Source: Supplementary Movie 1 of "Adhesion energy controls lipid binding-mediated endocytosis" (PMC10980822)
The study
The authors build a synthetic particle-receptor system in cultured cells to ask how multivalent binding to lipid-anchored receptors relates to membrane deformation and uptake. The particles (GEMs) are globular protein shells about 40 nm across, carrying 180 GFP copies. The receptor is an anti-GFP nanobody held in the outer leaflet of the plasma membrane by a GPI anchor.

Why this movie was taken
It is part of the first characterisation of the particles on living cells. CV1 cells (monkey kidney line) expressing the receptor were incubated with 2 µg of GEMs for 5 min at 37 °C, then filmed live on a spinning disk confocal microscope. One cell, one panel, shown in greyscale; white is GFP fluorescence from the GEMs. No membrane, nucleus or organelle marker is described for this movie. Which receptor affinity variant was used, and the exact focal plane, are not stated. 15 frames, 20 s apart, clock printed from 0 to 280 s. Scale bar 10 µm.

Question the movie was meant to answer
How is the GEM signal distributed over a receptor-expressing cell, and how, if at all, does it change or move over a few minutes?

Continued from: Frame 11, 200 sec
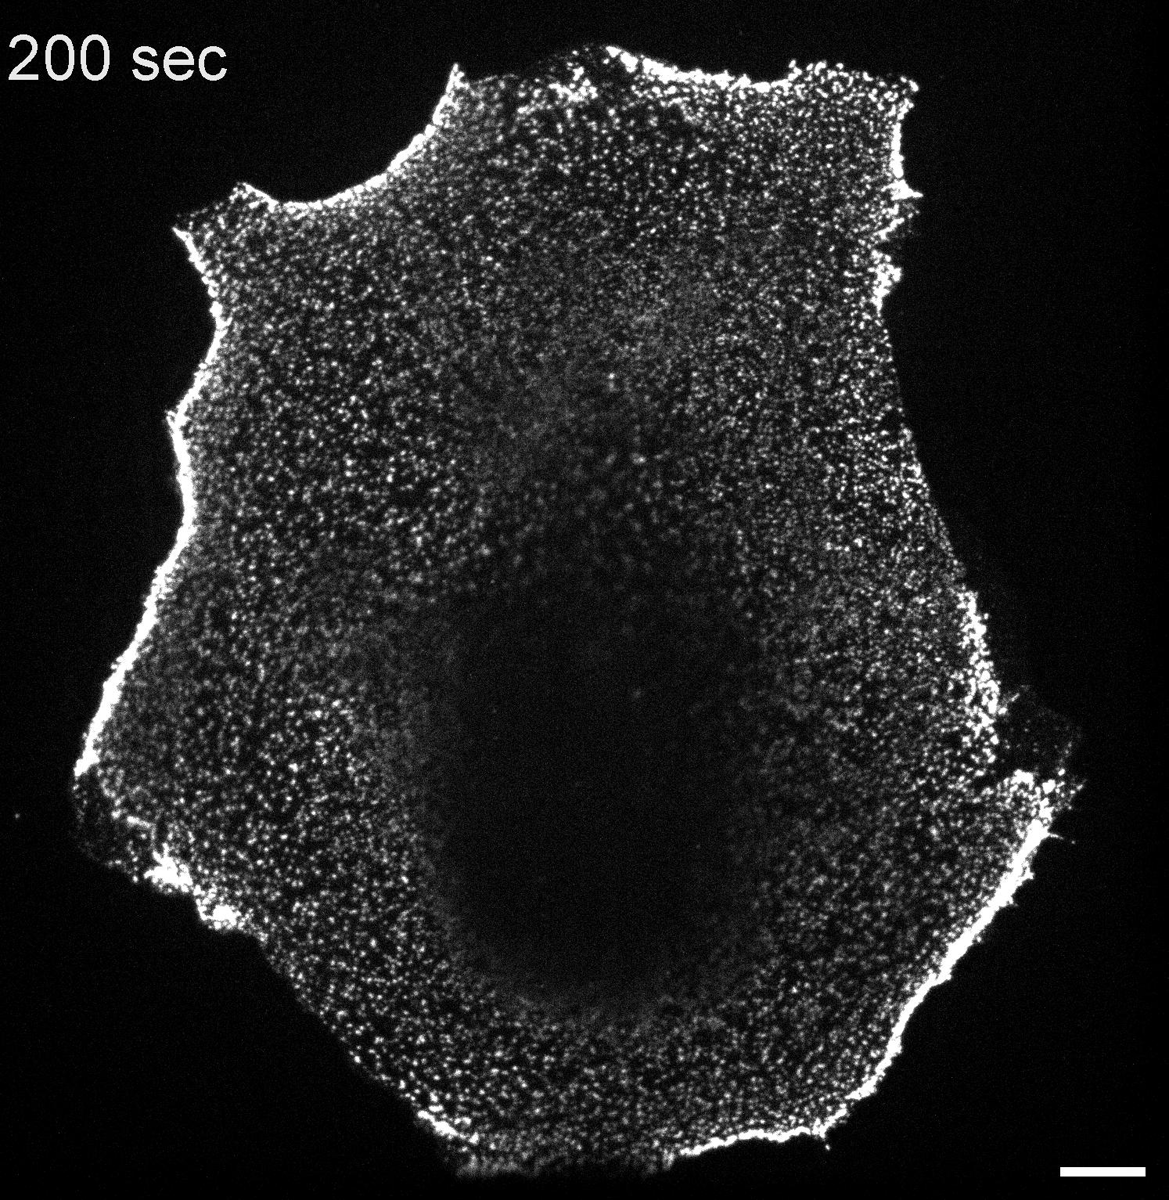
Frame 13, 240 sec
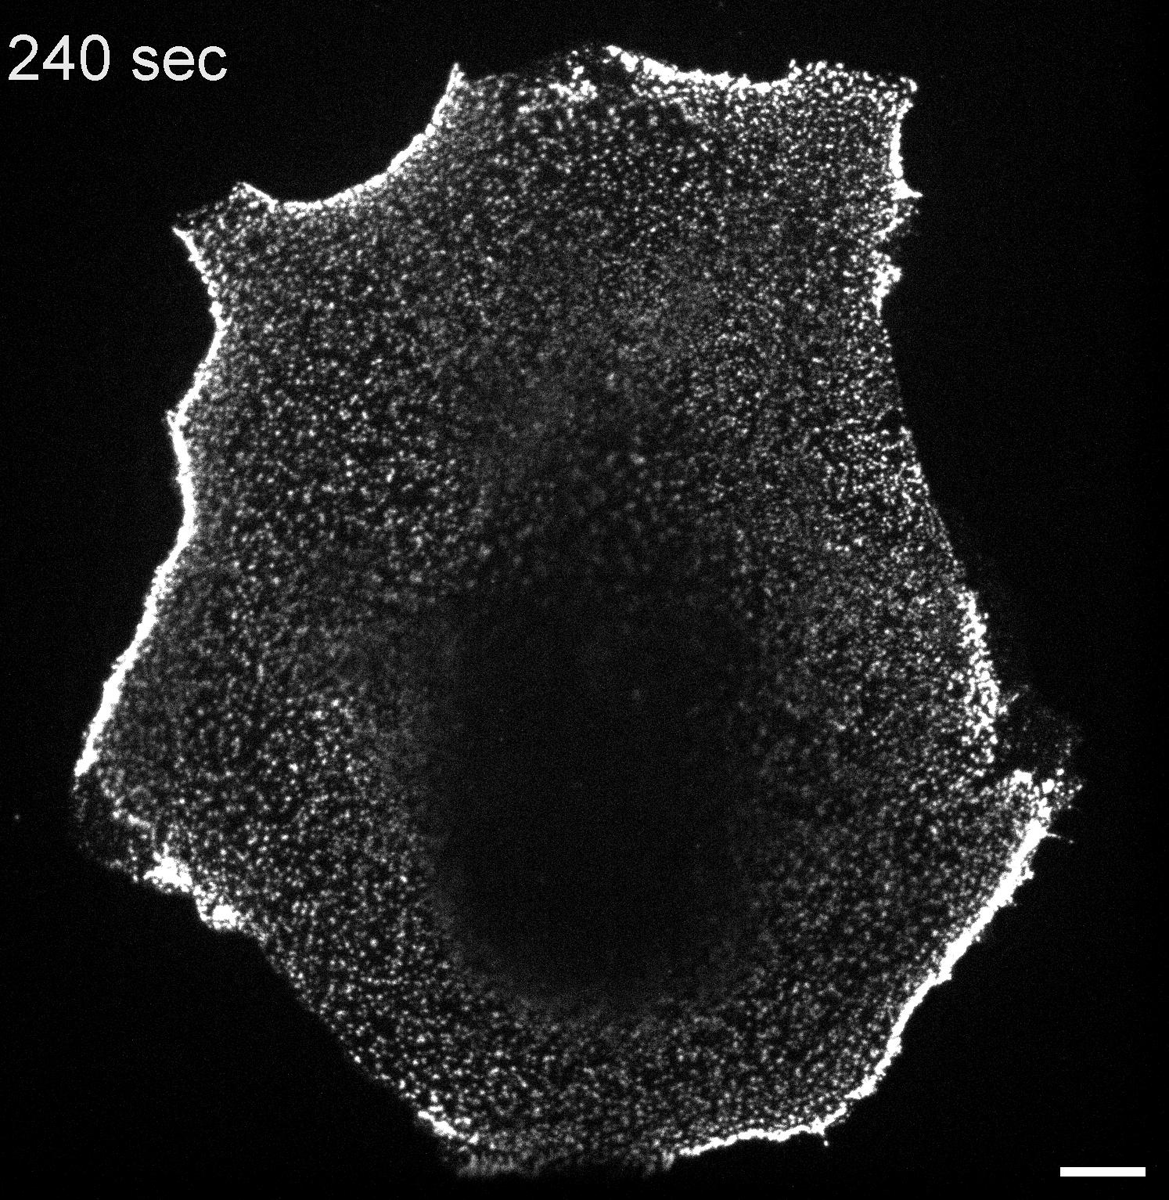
The brightest interior GEMs stay effectively pinned. Between the far margin and the nucleus, the short linear row and neighbouring clusters hold position for another 40 s, with typical shifts near 0.1 µm. Free GPI-anchored proteins in other cells diffuse roughly 0.1 to 0.6 µm²/s (PMC5691105), so these particles are at least a hundredfold slower. Drag that simply adds up over tens of bound nanobodies might not explain all of that, although simulated SV40 became virtually immobile with about 40 lipid receptors bound (PMC3828148). Partial wrapping, clustering or a cortical or substrate barrier may contribute, and already internalised particles remain possible.

The corner beside the lamella has not fully settled. Its GEMs creep inward by another 0.1 to 0.2 µm, and clusters 3 to 6 µm behind still move with them, so the slow retreat remains a coherent slide of the margin. The fibre's tip spot moves farther, about a quarter of a micrometre. The lamella stays sparse, and its few puncta largely keep their arrangement, so particles there do not look freer than elsewhere.

Signal over the far side of the cell again dims slightly without perinuclear gain, while the side toward the lamella holds steady, which fits a focus or tilt change.

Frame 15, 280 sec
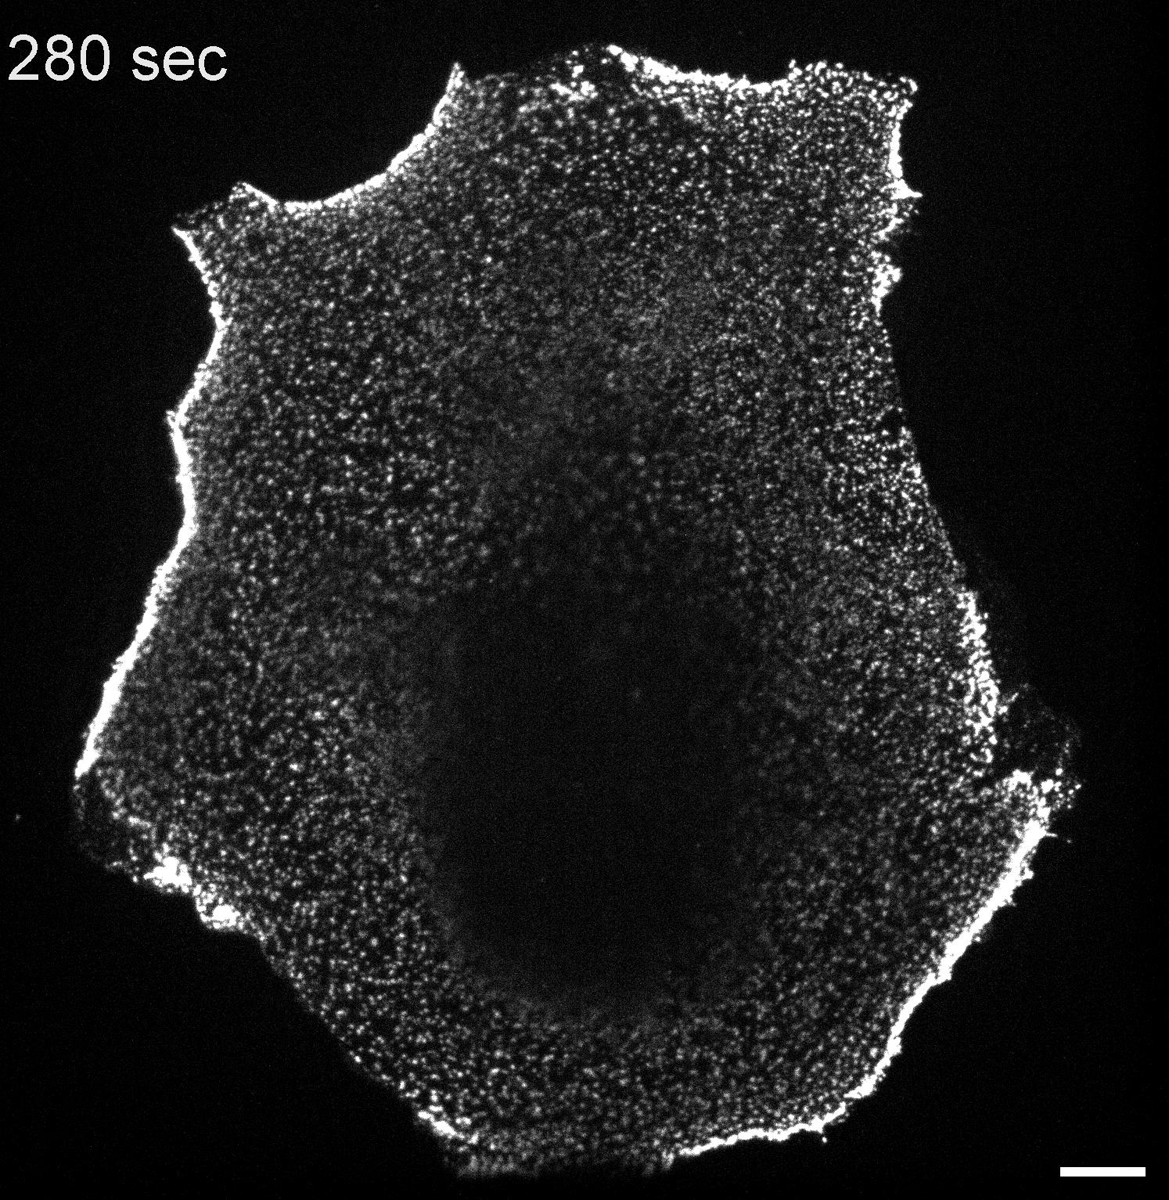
The cell ends the movie much as it began it: coated with discrete, mostly slow GEMs, with no sign of bulk uptake. Between the far margin and the nucleus, the brightest clusters again stay within a few tenths of a micrometre, so their confinement lasts for minutes. The faintest puncta still cannot be followed reliably at 20 s spacing.

The corner beside the lamella is nearly at rest. Its outermost GEMs and those 3 to 6 µm behind shift inward together by only about 0.1 µm. The fibre's tip spot still moves by about a quarter of a micrometre toward a nearly stationary base and the outer part of its shaft is lost, so the fibre is shortening rather than simply being carried. The lamella remains sparse, but with more resolved puncta, including along its rim, than at the start. Slow arrival of GEMs or a shift in focus could explain this.

The far side of the cell dims slightly again without perinuclear gain, while the side toward the lamella does not, consistent with a focus or tilt change. Individual internalisation events would need a surface marker or quench to detect. The dark nuclear oval suggests few GEMs lie beneath the nucleus, if focus is near the substrate; they probably bind mainly the exposed upper membrane.

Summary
The receptor is a lipid-anchored nanobody with no cytosolic tail, so a GEM with 180 GFPs can grip many receptors but has no direct link to coat or cortex. At 0 s the cell is already loaded: thousands of bound puncta over its surface, dense bands along inward-curving edges, and almost no signal in the medium. From 0 to 280 s most of this pattern persists. About 95% of the brightest quarter of puncta can be matched from one 20 s frame to the next, and trackable ones wander only about 0.3 µm in 140 s, an apparent mobility near 10⁻⁴ µm²/s. About half of the faintest cannot be matched. Multivalent drag, partial wrapping or cortical confinement probably slows the GEMs.

The main directed motion is local. One corner retreats by about 1.4 µm, roughly three quarters of it by 160 s, carrying its GEMs in formation. The adjoining margin follows by progressively less with distance. The neighbouring lamella remains sparse but its signal rises by nearly half after 20 s. The far side and perinuclear zone dim by 20 to 25% while the lamella side does not, which suggests a focus or tilt change rather than bleaching alone.

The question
The movie answers partly. Distribution is clear from 0 s on: discrete puncta cover the cell, marginal bands are dense, the lamella is sparse, and the nuclear region is dim, probably because of focus and cell thickness. Stability is also clear: the bands and overall pattern are retained at 80, 160, 200 and 280 s, with no bulk redistribution. Motion is largely answered for recognisable particles: corner GEMs travel with the retreating margin (0 to 160 s most clearly), and most others are nearly immobile, but 20 s sampling loses faint or fast particles. Uptake is not answered: without a membrane marker, surface-bound and internalised GEMs look alike, and wrapping is below optical resolution.

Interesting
First, the lamella stays GEM-poor for 280 s beside a heavily loaded margin, although its resolved puncta roughly double. It may have formed after the particle pulse, with slow GEMs only beginning to fill it, or it may have few receptors. The sparse labelling is certain, its cause is not, and focus may contribute to the gain. Stain receptors with a small monovalent GFP, or add differently coloured GEMs later.

Second, faint hazy signal just outside the corner at 0 s becomes several separate puncta by 280 s. Mobile GEMs may be slowing or clustering as membrane is gathered there. Confidence is low, since focus could do this. Fast imaging with single-particle tracking and a membrane marker would test it.

Third, the corner and its fibre move inward, the fibre tip by about 2.2 µm, roughly twice as far as the edge at its base. Cortical tension may be pulling a weakly attached protrusion that also shortens, or a GEM may be travelling inward along it. The movement is sure, the mechanism is not. Image actin and adhesions, inhibit myosin II, and compare cells without GEMs to learn whether particle binding contributes.

